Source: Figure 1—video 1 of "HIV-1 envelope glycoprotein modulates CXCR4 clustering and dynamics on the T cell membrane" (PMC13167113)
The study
The authors use single-particle tracking in TIRF microscopy on living human T cells to study the chemokine receptor CXCR4 at the plasma membrane, without stimulation or with its chemokine CXCL12, the HIV-1 envelope protein gp120, or virus-like particles.

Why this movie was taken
It is the unstimulated reference for companion movies with CXCL12 and gp120. It shows a live Jurkat T cell with endogenous CD4 but lacking endogenous CXCR4, transiently transfected with CXCR4-AcGFP (green), on fibronectin-coated glass; the caption also says DMSO-treated. TIRF lights only about 90 nm next to the glass; each spot is one or more labelled receptors, and spot brightness is used to estimate receptor number. Single panel, 488 nm excitation. The caption gives 10.2 frames/s for acquisition and display (Methods: 100 ms per frame, 500-frame sequences). The file has 750 frames. No clock is printed. Scale bar 3 µm.

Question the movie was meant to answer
How are CXCR4 spots distributed at the membrane of an unstimulated cell, how bright are they, and how, if at all, do they move?

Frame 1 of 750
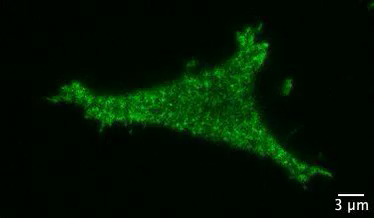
This T cell carries CXCR4, a seven-helix, G-protein-coupled receptor that normally binds CXCL12 to guide migration, and that HIV-1 uses as a co-receptor after its gp120 engages CD4. Because this Jurkat cell lacks its own CXCR4, transfected CXCR4-AcGFP should be the only CXCR4 at its surface, while endogenous CD4 is present but unlabelled. In earlier tracking of resting Jurkat cells on fibronectin, most CXCR4 particles were monomers or dimers and about 88% were mobile, whereas CXCL12 produced larger, less mobile nanoclusters (PMC11383527). With neither CXCL12 nor gp120 added, the movie probes that resting organisation and mobility.

The cell is already spread on fibronectin, probably held by integrins, with three arms spanning about 33 µm and fine projections at their ends and along one edge; these could be filopodia or retraction fibres. CXCR4 covers the whole adherent membrane, including the arms, as many small, dim spots crowded over a diffuse background, with no dominant large cluster or cap. Signal in the central body is about a third weaker than in the long arm, which could mean fewer receptors or membrane lying farther from the glass. Separate labelled patches nearby may be other contacts of this cell or shed membrane. At this density many spots overlap, so receptor number per spot cannot be judged by eye, and one frame says nothing about movement.

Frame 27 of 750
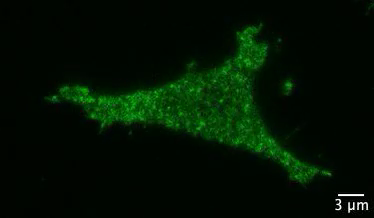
The unstimulated T cell keeps its three-armed footprint but remodels the ends of its arms. At the lower arm, membrane fills the gap in the fork, about 1 µm deep, while the upper arm broadens into a rounded pad and the lobe on the long arm flattens. The fork fills almost at once, within about 0.7 s if the file spans the full 500-frame recording, and its signal then fluctuates rather than building steadily. That is too fast for ordinary lamellipodial growth, so membrane already present probably settles into the thin TIRF layer, although actin-driven protrusion may contribute to the slower changes.

CXCR4 remains spread over the body and arms as small spots, including in the newly visible membrane, and forms no large cluster. The spot pattern differs at each moment compared, as expected if receptors diffuse, but noise, blinking and overlap could also reshuffle it, so individual paths cannot be followed here. The slight overall dimming is probably AcGFP bleaching, not receptor loss by internalisation.

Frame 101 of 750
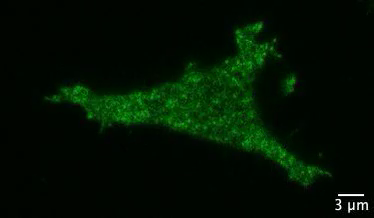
The unstimulated T cell keeps its overall hold on the fibronectin while remodelling its upper arm. The rounded pad there narrows and splits into a terminal head and a side branch, whose thin, spotted projections reach about 1.5 µm past the pad's former edge. Faint spots already lay there, so the branch may be partly an existing process settling onto the glass rather than new actin-driven growth. The pad's earlier broadening was therefore not sustained spreading. Along the upper edge, membrane also fills in beneath a small protrusion.

CXCR4 enters these projections and still covers the whole footprint without a persistent large cluster or cap. Brighter patches up to about 1 µm appear in different places and do not last, so they probably reflect overlapping spots or membrane undulating closer to the glass rather than stable receptor assemblies. The central body stays about a third dimmer than the long arm, as at the start. Both dim together, which fits bleaching and gives no sign that the centre lifts or loses receptors during this interval.

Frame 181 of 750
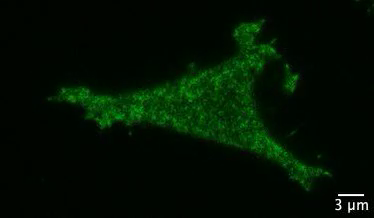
The resting T cell keeps its overall footprint but reworks its contacts at the ends of its arms. Along the lower margin of the long arm, membrane gradually fills in around a thin projection, building a ragged flap that extends about 1 µm from the former edge. This probably reflects local actin-driven spreading or membrane settling onto the glass. The upper arm's head narrows, then broadens again late on, while membrane at the lower arm's tip withdraws and partly reopens the earlier notch.

A CXCR4-bearing, beaded strand strengthens between the upper arm's side branch and the nearby separate patch. That makes the patch more likely a distant contact of this cell, perhaps joined by a retraction fibre, than shed membrane, although a short dark gap remains. The patch is not fixed: its outer edge creeps about 0.3 µm farther from the cell.

CXCR4 enters the new flap and stays dispersed, with no lasting large cluster. Its spots keep rearranging, consistent with receptor mobility, but crowding still prevents following individual paths or counting receptors per spot.

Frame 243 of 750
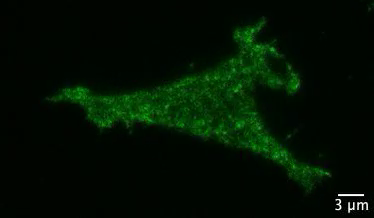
The resting T cell gains a second broad contact on the upper arm's inner side: a CXCR4-bearing band about 3-4 µm long now curves from the arm's base to the formerly separate patch. Together with the beaded strand, it encloses a dark gap, strengthening the view that the patch belongs to this cell. Faint, diffuse signal occupies this region before the band sharpens, within roughly 3 s. That is too fast for ordinary lamellipodial growth, so existing membrane probably settled into the TIRF layer. The patch meanwhile creeps another 0.2-0.3 µm outward, so it still behaves as a living contact rather than debris stuck to the glass.

Elsewhere, the upper arm's head thins to a narrow process, and the body's upper edge draws back, leaving its small protrusion as an isolated spot. Membrane refills the lower arm's notch, so that earlier withdrawal was reversible.

CXCR4 occupies the new band and remains dispersed. Several brighter patches, up to about 1 µm, stand out late near the lower margin; receptor grouping, spot overlap or closer membrane could explain them, and their persistence is untested.

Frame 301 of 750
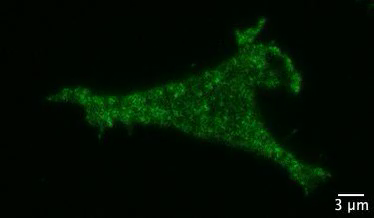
The resting T cell consolidates one connection on its upper arm and gives up another. The beaded outer strand fills in within about 2 s at the stated rate and becomes a continuous CXCR4-bearing process reaching the formerly separate patch, closing the gap that had left its attachment uncertain. Meanwhile the inner band dims and loses its reach to that patch, leaving an opening by the end. That band was therefore a transient contact; its membrane probably retracted or lifted out of the TIRF layer, though the frames cannot separate these.

At the lower margin of the long arm, the flap thins to a projection extending about 1 µm beyond it, perhaps a filopodium or a retraction fibre left as the membrane withdraws.

CXCR4 remains dispersed. The brighter patches near the body's lower margin do not persist, while others appear along the upper edge, favouring passing overlap or membrane undulation over stable large receptor clusters. Small, short-lived assemblies remain possible.

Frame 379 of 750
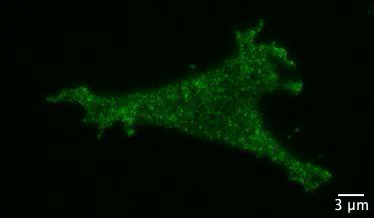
The resting T cell reverses the exchange of contacts on its upper arm. Its outer CXCR4-bearing process, which had looked consolidated, thins and parts near the distal patch about midway through the interval, then shortens toward the arm. The patch, after creeping outward earlier, now stays put and becomes a short stub pointing back at the body, so it is probably anchored to the fibronectin for now. Meanwhile, membrane fills much of the dark gap between arm and inner band, forming a broad lobe that faces the stub. The outer connection was therefore as transient as the inner one; lifting out of the TIRF layer or true retraction could explain its loss.

On the long arm's lower margin, a faint second projection strengthens into a blunt process about 1.5 µm long, and the lower arm's tip refills its notch late on.

CXCR4 remains dispersed and enters these structures. The earlier bright patches along the upper edge fade while others appear, again without a lasting large cluster.

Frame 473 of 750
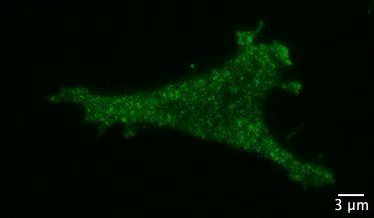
The resting T cell turns the shortened outer process on its upper arm into a broad, rounded lobe. The process first becomes a stubby, hooked extension, and its concave inner side fills in only near the end, within about 1.5 s at the stated rate. Membrane settling into the TIRF layer explains that last step more readily than new growth. Midway, a thin CXCR4-bearing link appears to bridge the inner lobe and the distal patch, then weakens. The patch again holds its position, supporting its anchorage to the fibronectin.

The upper arm's head compacts while keeping one thin projection, the long arm's two lower projections weaken, and the lower arm's fanned tip narrows as its lower side dims.

CXCR4 signal becomes stronger late at the base of the lower arm, across about 3 µm. This region contains many spots rather than one cluster, and had brightened before, so closer membrane is likelier than receptor capping, though local receptor enrichment remains possible. Elsewhere CXCR4 stays dispersed.

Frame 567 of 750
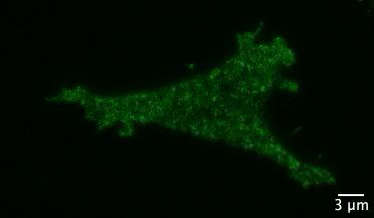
The resting T cell rebuilds the flap under its long arm. The two lower projections, weak at the start, strengthen first. The one nearer the arm's tip then shortens by about 1 µm while membrane fills in around its base, within about 1.5 s; the other becomes a curved, blunt knob. The knob probably stayed attached to the fibronectin, while the thin projection withdrew or lifted as membrane beside it spread or settled onto the glass.

On the upper arm, the outer lobe holds its dense, pointed shape until late, then becomes rounded and more spotted, perhaps because a tightly apposed or folded edge relaxed. The distal patch regains a narrow CXCR4-bearing link to the inner lobe by mid-interval. The link dims at times near the end but is not clearly lost, and the patch slides about 0.2 µm back toward the cell.

CXCR4's bright zone at the base of the lower arm fades, arguing against stable receptor capping and favouring transiently closer membrane. Spots elsewhere keep rearranging without a lasting large cluster, and overall signal declines slightly, consistent with bleaching.

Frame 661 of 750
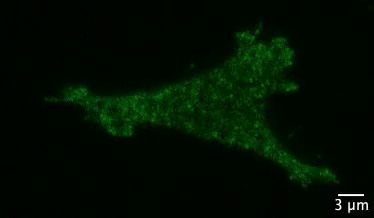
The resting T cell turns the flap under its long arm into a broad, rounded lobe. Membrane gradually fills the space beside the curved knob until the knob is absorbed, while the flap's corner nearer the arm's tip draws back. Contact therefore shifts toward the body rather than simply growing, probably through local actin remodelling, membrane settling onto the glass, or both.

On the upper arm, the inner lobe keeps its CXCR4-bearing bridge to the distal patch throughout and broadens it by the end, making the patch the tip of a blunt finger. The patch barely moves, so its anchorage still seems likely, but earlier links here were transient. The lower arm's tip narrows late and reopens its notch, another reversal at that site, yet its leading point reaches about 0.2 µm farther than before.

CXCR4 remains dispersed as small, rearranging spots, and brief bright patches do not build into a large cluster. The isolated spot off the upper edge fades more than the cell does, so local detachment or membrane lifting probably adds to bleaching there.

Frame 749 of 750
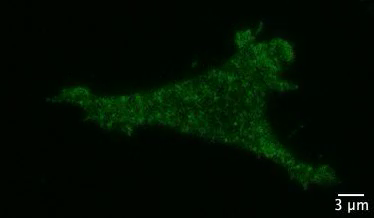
The resting T cell gives up the broad flap under its long arm. The flap keeps its reach at first, then dims and draws back gradually, leaving a ragged edge with a projection of about 1 µm. Membrane retraction or lifting could explain this, with the projection perhaps remaining attached to the fibronectin. On the upper arm, the outer lobe rounds up and the finger to the distal patch stays joined, its longest-lasting link so far, though its tip dims late. The lower arm's tip refills its notch and ends as a broader fan, about 1 µm beyond where it began. That advance built up gradually over the second half, so slow net spreading underlies the quick reversals at the edge.

The isolated spot off the upper edge becomes visible again, so its earlier fading was more likely reversible lifting than detachment.

CXCR4 ends as it began: small, dim, rearranging spots across the footprint, with no lasting large cluster or cap. That fits a mobile, dispersed resting receptor, but diffusion rates and receptors per spot still require tracking and calibrated brightness.

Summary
CXCR4 is a membrane receptor that guides T-cell migration by sensing CXCL12 and serves HIV-1 as a co-receptor. In this unstimulated Jurkat cell on fibronectin, CXCR4-AcGFP stays spread across the adherent membrane as small, dim spots. The distinct frames appear to be three of every four from a 500-frame recording, so the movie probably spans about 49 s. The three-armed footprint holds, probably through integrins, and grows by about 15% while the arm ends keep remodelling. A beaded strand approaches a separate distal patch by about 12 s, and an inner band appears by 16 s. The outer strand becomes continuous by about 18 s and is broken by 24 s. By 31-37 s the arm carries a broad outer lobe, and from about 34 s an inner link to the patch lasts to the end, broadening into a finger. A flap under the long arm builds, thins, rebuilds and withdraws, while the lower arm's tip advances about 1 µm. CXCR4 enters all these structures. Actin remodelling and membrane settling or lifting probably both contribute. Signal over the cell interior falls by about 44%, most likely mainly through bleaching.

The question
The movie answers partly. Distribution is the clearest part: frames 1, 181, 301, 567 and 749 all show CXCR4 dispersed over body and arms, with no lasting large cluster or cap. Bright patches in the body almost all last under 1 s and could be overlapping spots or closer membrane; longer-lasting bright zones lie at the arm ends. Spots look mostly dim and fairly similar, but crowding, background and bleaching prevent estimates of receptor number, so monomers, dimers and small oligomers cannot be told apart. The changing part of the fine spot pattern loses its resemblance to itself over about 0.4-0.7 s, over a slower-changing background. Its loss follows acquisition time step by step, which favours movement over noise alone, though blinking and membrane movement also contribute. Resting CXCR4 in similar Jurkat cells was about 88% mobile (PMC11383527). Individual paths, diffusion rates and immobile fractions need tracking here. In the companion movies, the CXCL12 cell has larger, brighter spots that hold their place longer, while another unstimulated cell resembles this one; single cells cannot establish the effect.

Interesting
1. The unstimulated cell repeatedly makes and loses contacts at its arm ends (frames 181-749), yet its footprint slowly expands. Fibronectin adhesion may sustain protrusion without added chemokine. The changes are clear; their cause is uncertain. Interference reflection imaging with an actin reporter, with and without Arp2/3 inhibition, could separate growth from settling.

2. The distal patch creeps outward nearly 1 µm over the first 20 s, holds there, then slides partly back, while links to it come and go. It may be an adhesion that slips slowly and guides returning membrane. I am fairly confident it belongs to the cell and adheres, but not that it guides. Imaging paxillin or active β1 integrin, then blocking integrin, would test this.

3. The central body is about a third dimmer than the long arm from first frame to last. The membrane may arch over the nucleus, or CXCR4 may favour the arms. The steady contrast shows a stable arrangement, and I favour an arched membrane. Dividing CXCR4 signal by a uniform membrane dye, or imaging at several TIRF angles, would distinguish these.

